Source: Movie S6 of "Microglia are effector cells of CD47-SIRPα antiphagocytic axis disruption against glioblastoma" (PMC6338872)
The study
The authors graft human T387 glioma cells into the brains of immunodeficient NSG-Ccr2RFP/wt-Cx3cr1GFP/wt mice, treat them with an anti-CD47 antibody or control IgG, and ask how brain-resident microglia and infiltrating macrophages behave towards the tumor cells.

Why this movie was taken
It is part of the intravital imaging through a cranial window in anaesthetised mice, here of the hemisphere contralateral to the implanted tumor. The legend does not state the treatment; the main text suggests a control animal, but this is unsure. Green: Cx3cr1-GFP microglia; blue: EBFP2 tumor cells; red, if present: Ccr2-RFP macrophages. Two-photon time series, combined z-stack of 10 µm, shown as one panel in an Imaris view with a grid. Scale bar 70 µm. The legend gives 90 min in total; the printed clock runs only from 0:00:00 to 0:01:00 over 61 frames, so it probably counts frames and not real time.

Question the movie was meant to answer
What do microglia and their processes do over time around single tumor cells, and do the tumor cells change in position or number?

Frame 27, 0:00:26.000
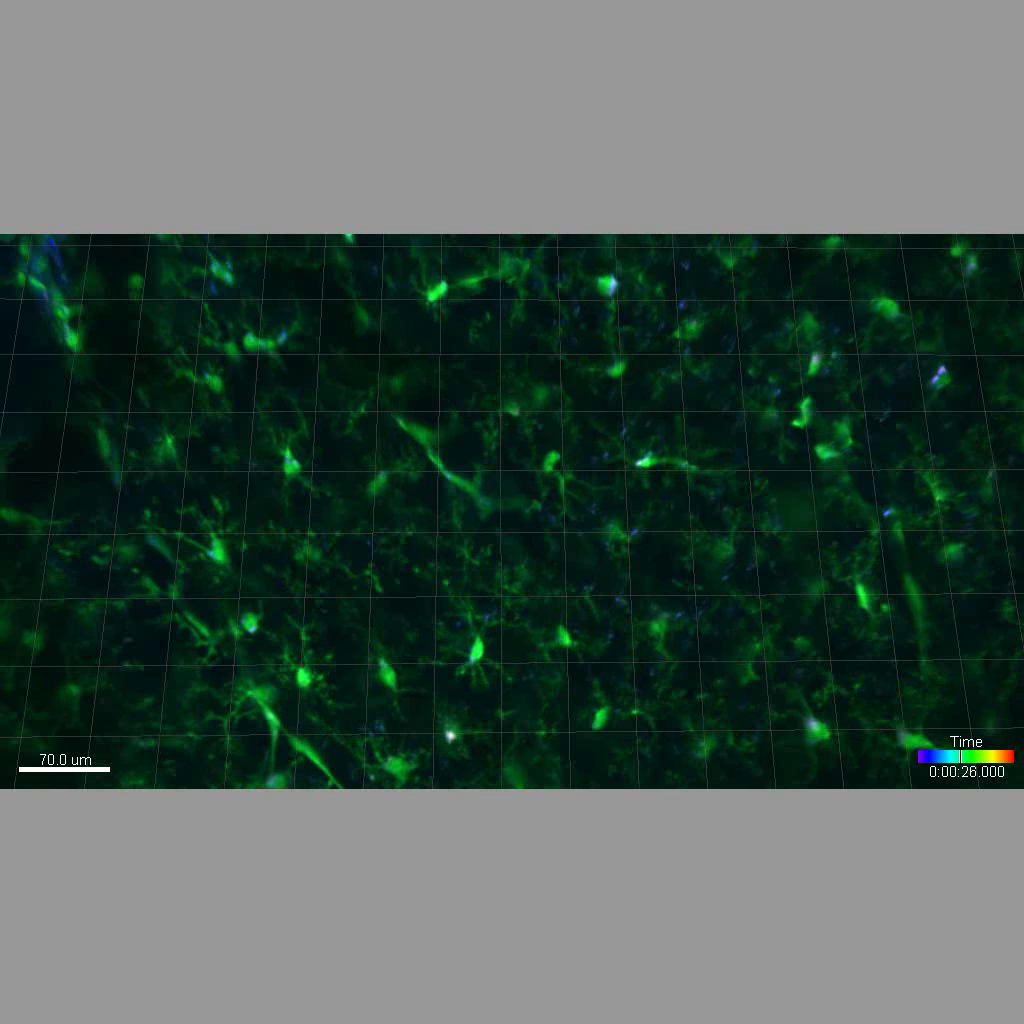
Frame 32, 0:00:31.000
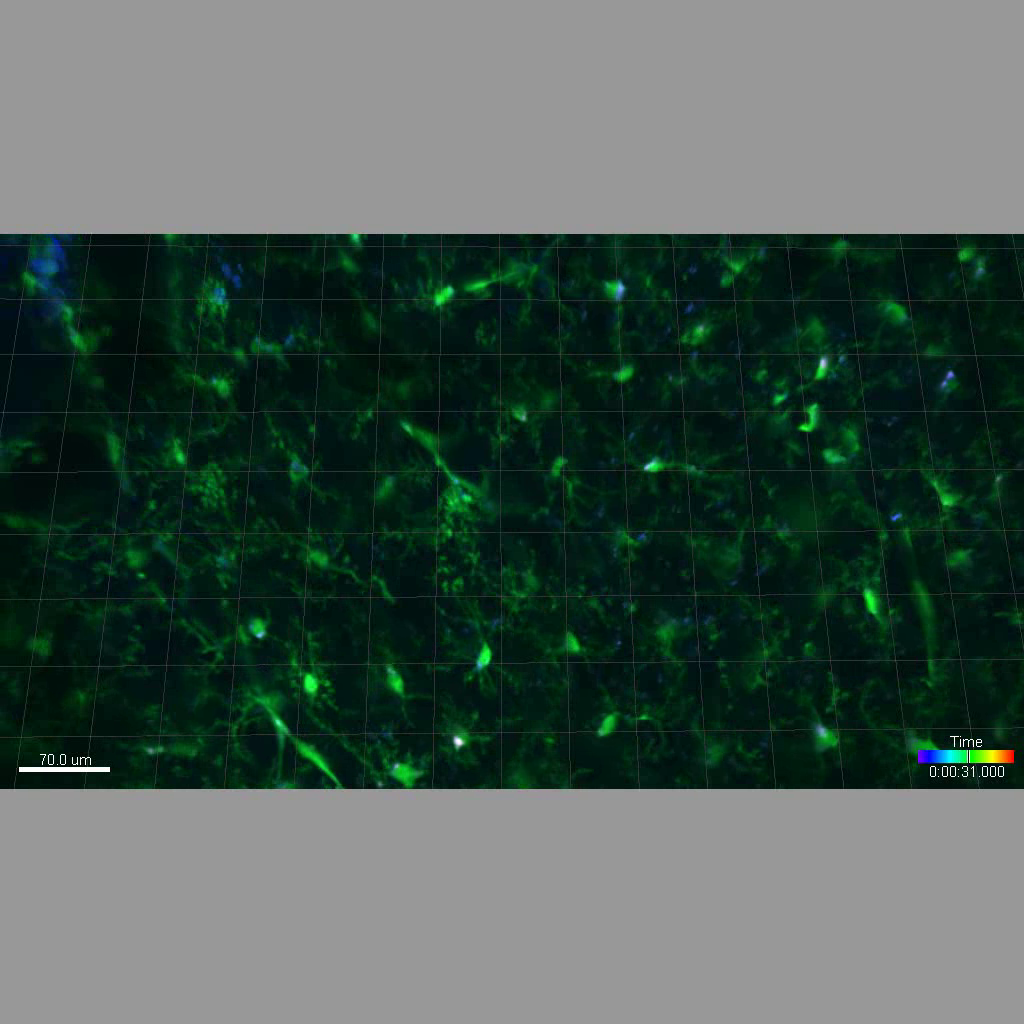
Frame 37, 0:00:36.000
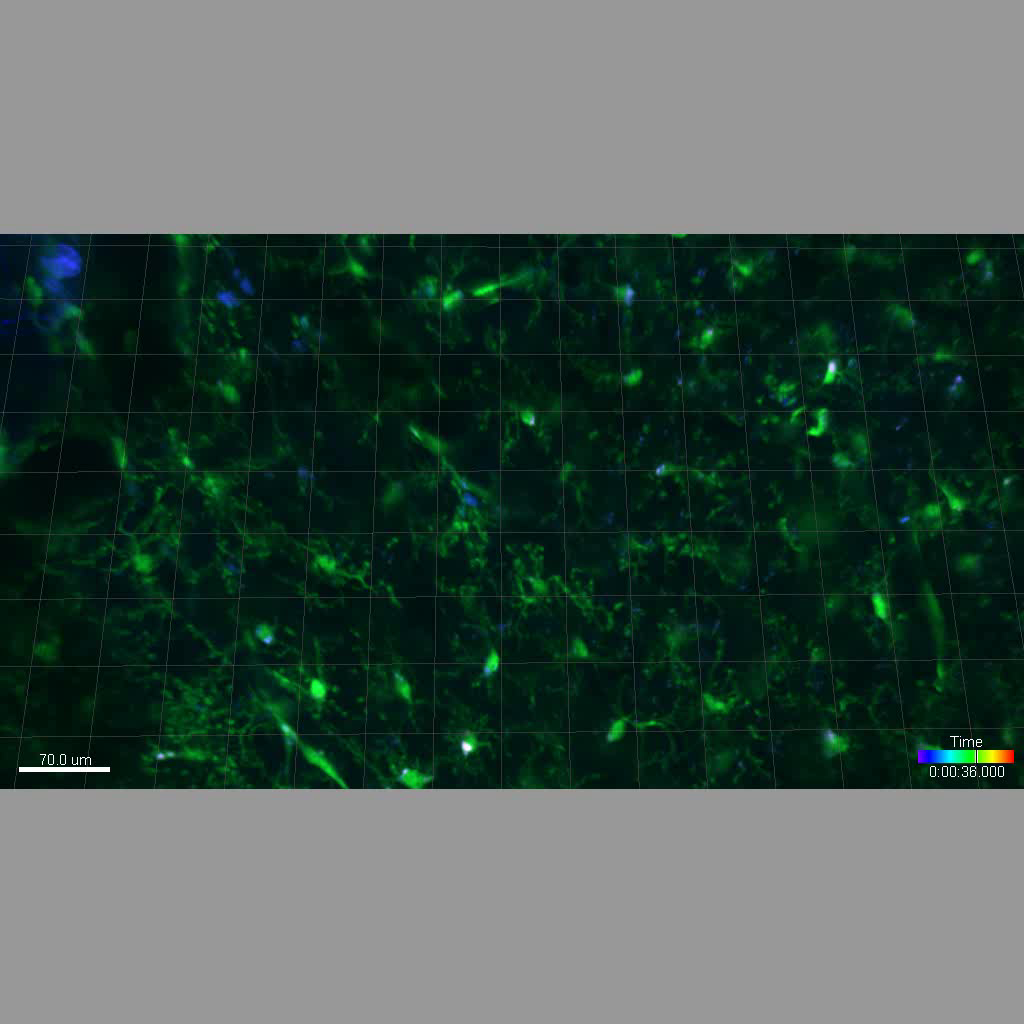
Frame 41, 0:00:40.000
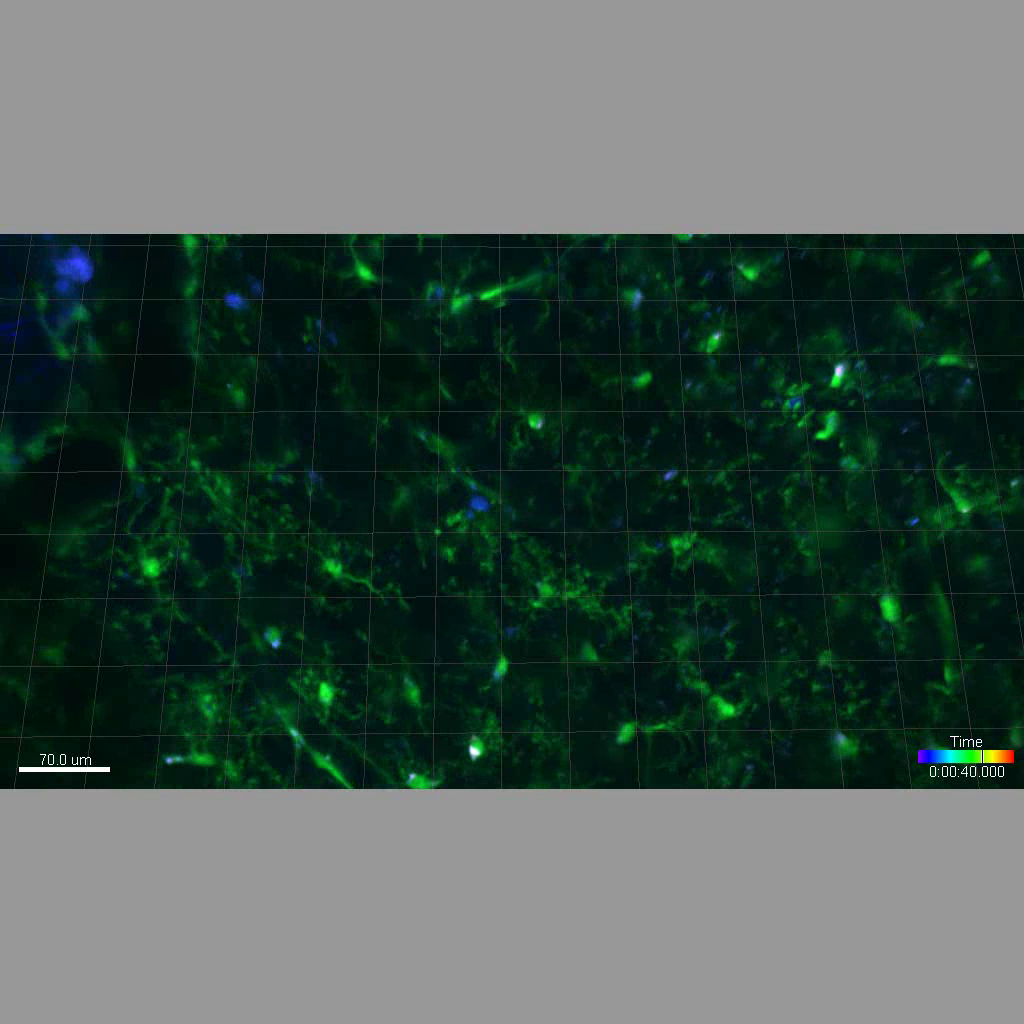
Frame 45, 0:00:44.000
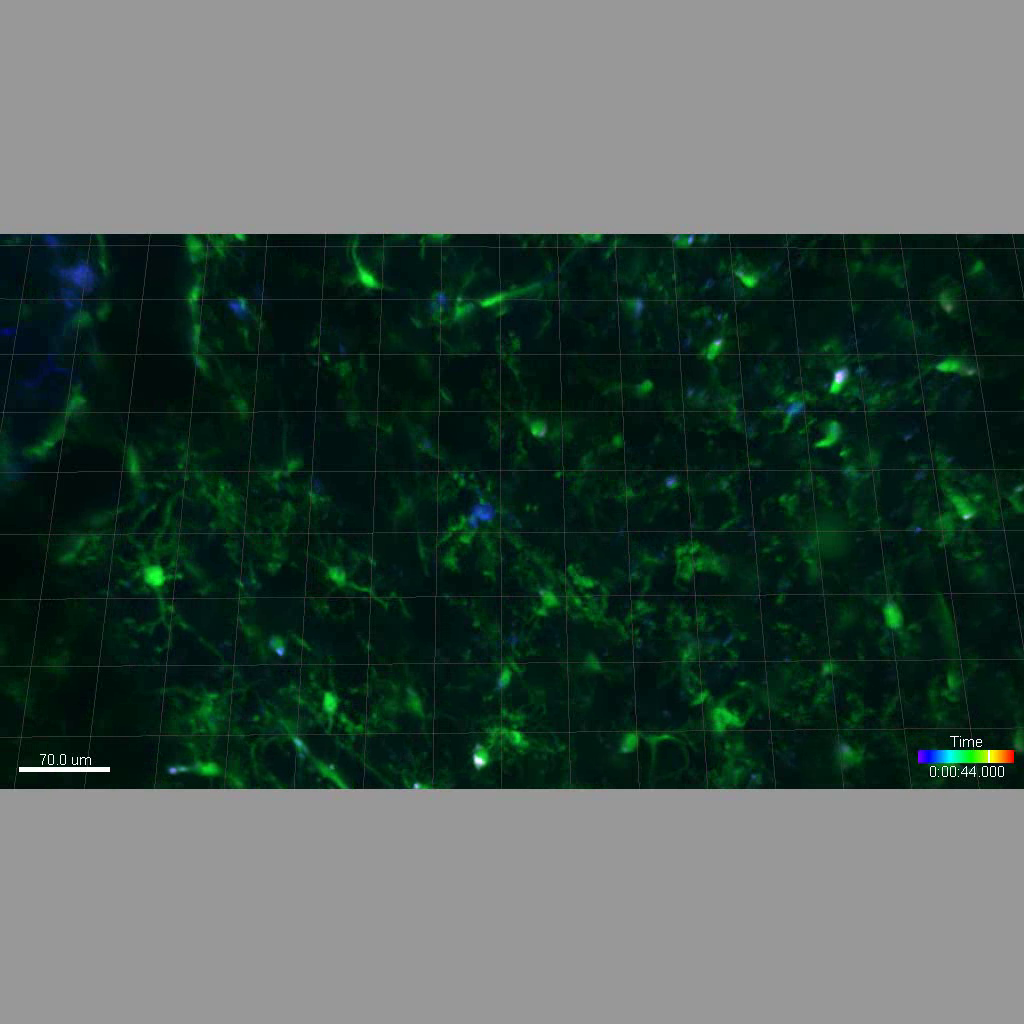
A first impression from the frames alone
Process balls condense to a spot within 2-3 frames while nearby somata stay in view for tens of frames. Seen: scattered GFP-positive beads form a ball roughly 30-40 µm wide, tighten to a compact bright spot within a few frames, and then become stouter processes or dim. The small lower-left soma beside one site and the mixed-channel soma at the bottom stay recognisable from about frame 18 to frame 50. Inference: if the slab sank slowly enough to keep roughly 10 µm somata in view that long, it should not sweep through a whole arbor and soma in about 3 frames. My notes favoured drift because total GFP rises, but tips recruited from above and below the 10 µm slab would also raise it. Established: microglial tips converge on point sources of ATP through P2Y12. Brief local release from astrocytes, leaking capillaries or laser microdamage could therefore produce a transient, self-ending gathering. A tilted or uneven depth step remains a real alternative.

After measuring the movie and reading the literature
Microglial processes appear to gather on spots
In brain tissue far from an implanted tumour, clouds of bead-like microglial process tips appeared at three of five measured spots and shrank into compact knots within a few frames, probably a known kind of process gathering, although shifting focal depth is not excluded.

Microglia extend fine processes whose tips can run together onto one point when something there releases a signal such as ATP. The first reader saw bead balls tightening here and asked whether that was such a gathering or the focal plane sinking.

What decides this, depth stacks and tracks of single tips, is not in the file. Two tests of time direction also failed to help the claim: contraction was favoured equally on time-reversed data (45:16 and 43:20), and condensing patches hardly outnumbered dispersing ones (20:17, or 9:9 with a stricter limit).

The observation itself holds. At the lower left, a bead cloud about 50 µm wide at frame 36 is a 20 µm knot by frame 39, its peak rising fourfold. Below the capillary-like profile beads become a spot at frames 30-33, though it does not stay compact. A third case, not listed by the reader, lies at upper left, frames 31-34. So 3 of 5 sites measured go from cloud to knot; the other two end in bodies that may be somata, and their width does not shrink.

Each site changes in a burst. At the lower-left site the local frame-to-frame correlation is 0.98 before, 0.51 during and 0.91 after. Between frames 34 and 40 the site keeps only 0.10, while rings 47 and 62 µm away keep medians of 0.83 and 0.79, with some directions as low as 0.33. A uniform sinking of the slab fits this poorly. At the upper-left site the ring also changes (0.54 and 0.65), so the argument is weak there. The reader's persistence argument is sound for the small soma and weaker for the bottom soma.

I put active convergence at 60-65% and a change of depth or local tissue shift at about 35%. Clouds appear over their full width in one frame with no incoming processes seen, which is awkward for convergence. At 1.5 min per frame the lower-left contraction is about 3.4 µm/min, somewhat above published damage-directed speeds.

The trigger is untested. A tumour cell emerges at one of five sites. Light damage, local ATP and leaking vessels all remain possible.

The source paper speaks only of scanning and of the upcoming tumour cell; its text, Fig. 5 and the SI legends describe no such gathering. The nearest paper opened reports spontaneous microglial process convergence in slices and in vivo, rare in intact cortex. Only the glioma setting would be new, and it rests on one recording; the other movies could not test it.

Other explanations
1. Depth drift or uneven tissue shift bringing arbors into the slab: about 35%. For: slow drift is real (xy about 37 px over f18-f50; profiles fade, end frames go dark); D and E end in body-like objects; the time-direction tests show no net condensation; around C the change is broader. Against: at B a uniform shift would not leave most surroundings near 0.8-0.9 with the centre at 0.10, nor return to calm while drift continues. It is the best account of E and possibly D.
2. Splice, compression or channel glitch: under 3%. The one splice is at f17-18; beads persist and evolve over frames.
3. Causes if the convergence is real (none tested): (a) light damage from long two-colour imaging; no event before about f29 in this field, but no bright autofluorescent spot at B or C (blue excess at most 20). (b) local ATP release or neuronal hyperexcitability. (c) attraction to a tumour cell: plausible at 1 of 5 sites (A, blue excess 68 to 178 over f30-48); B-E show none. (d) capillary leak: no dye.

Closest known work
Nearest opened: PMC5237828 (Eyo et al. 2017; passages): microglial processes spontaneously converge at distinct sites and make transient focal aggregations, in slices and in vivo; low in intact cortex, raised after seizures; P2Y12-dependent. Same: Cx3cr1-GFP, two-photon, focal transient gathering, isoflurane. Differs: seizure model, z-stacks each minute, no tumour. Left as new: only the setting, glioma-bearing brain opposite the graft. PMC6513965 (Sun et al. 2019; passages): processes directed at deliberate laser damage in vivo, up to 2.6 µm/min under isoflurane. PMC4323526 (Eyo et al. 2015; not in the open collection; known by citation only). PMC8128155 (abstract only): review of process convergence on axons. Searches on glioma with process convergence or microglial imaging gave no matching report.

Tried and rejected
(1) Scaling match for contraction: recovers imposed scaling, but time-reversed data gave nearly the same excess; not used as support. (2) Time-symmetric census of condensing against dispersing patches: 20:17, 9:9 with the stricter limit; no support. (3) My first neighbour patches (0.88-0.92) were selected; patches above (0.79) and left (0.56) of B were lower. Replaced by full rings. (4) Blue foci as a common target: only A. (5) Radial rms radius: insensitive. (6) Some low-correlation patches are edges, dim areas or a moving soma-like body. (7) A heavier first run of the scaling test returned nothing.

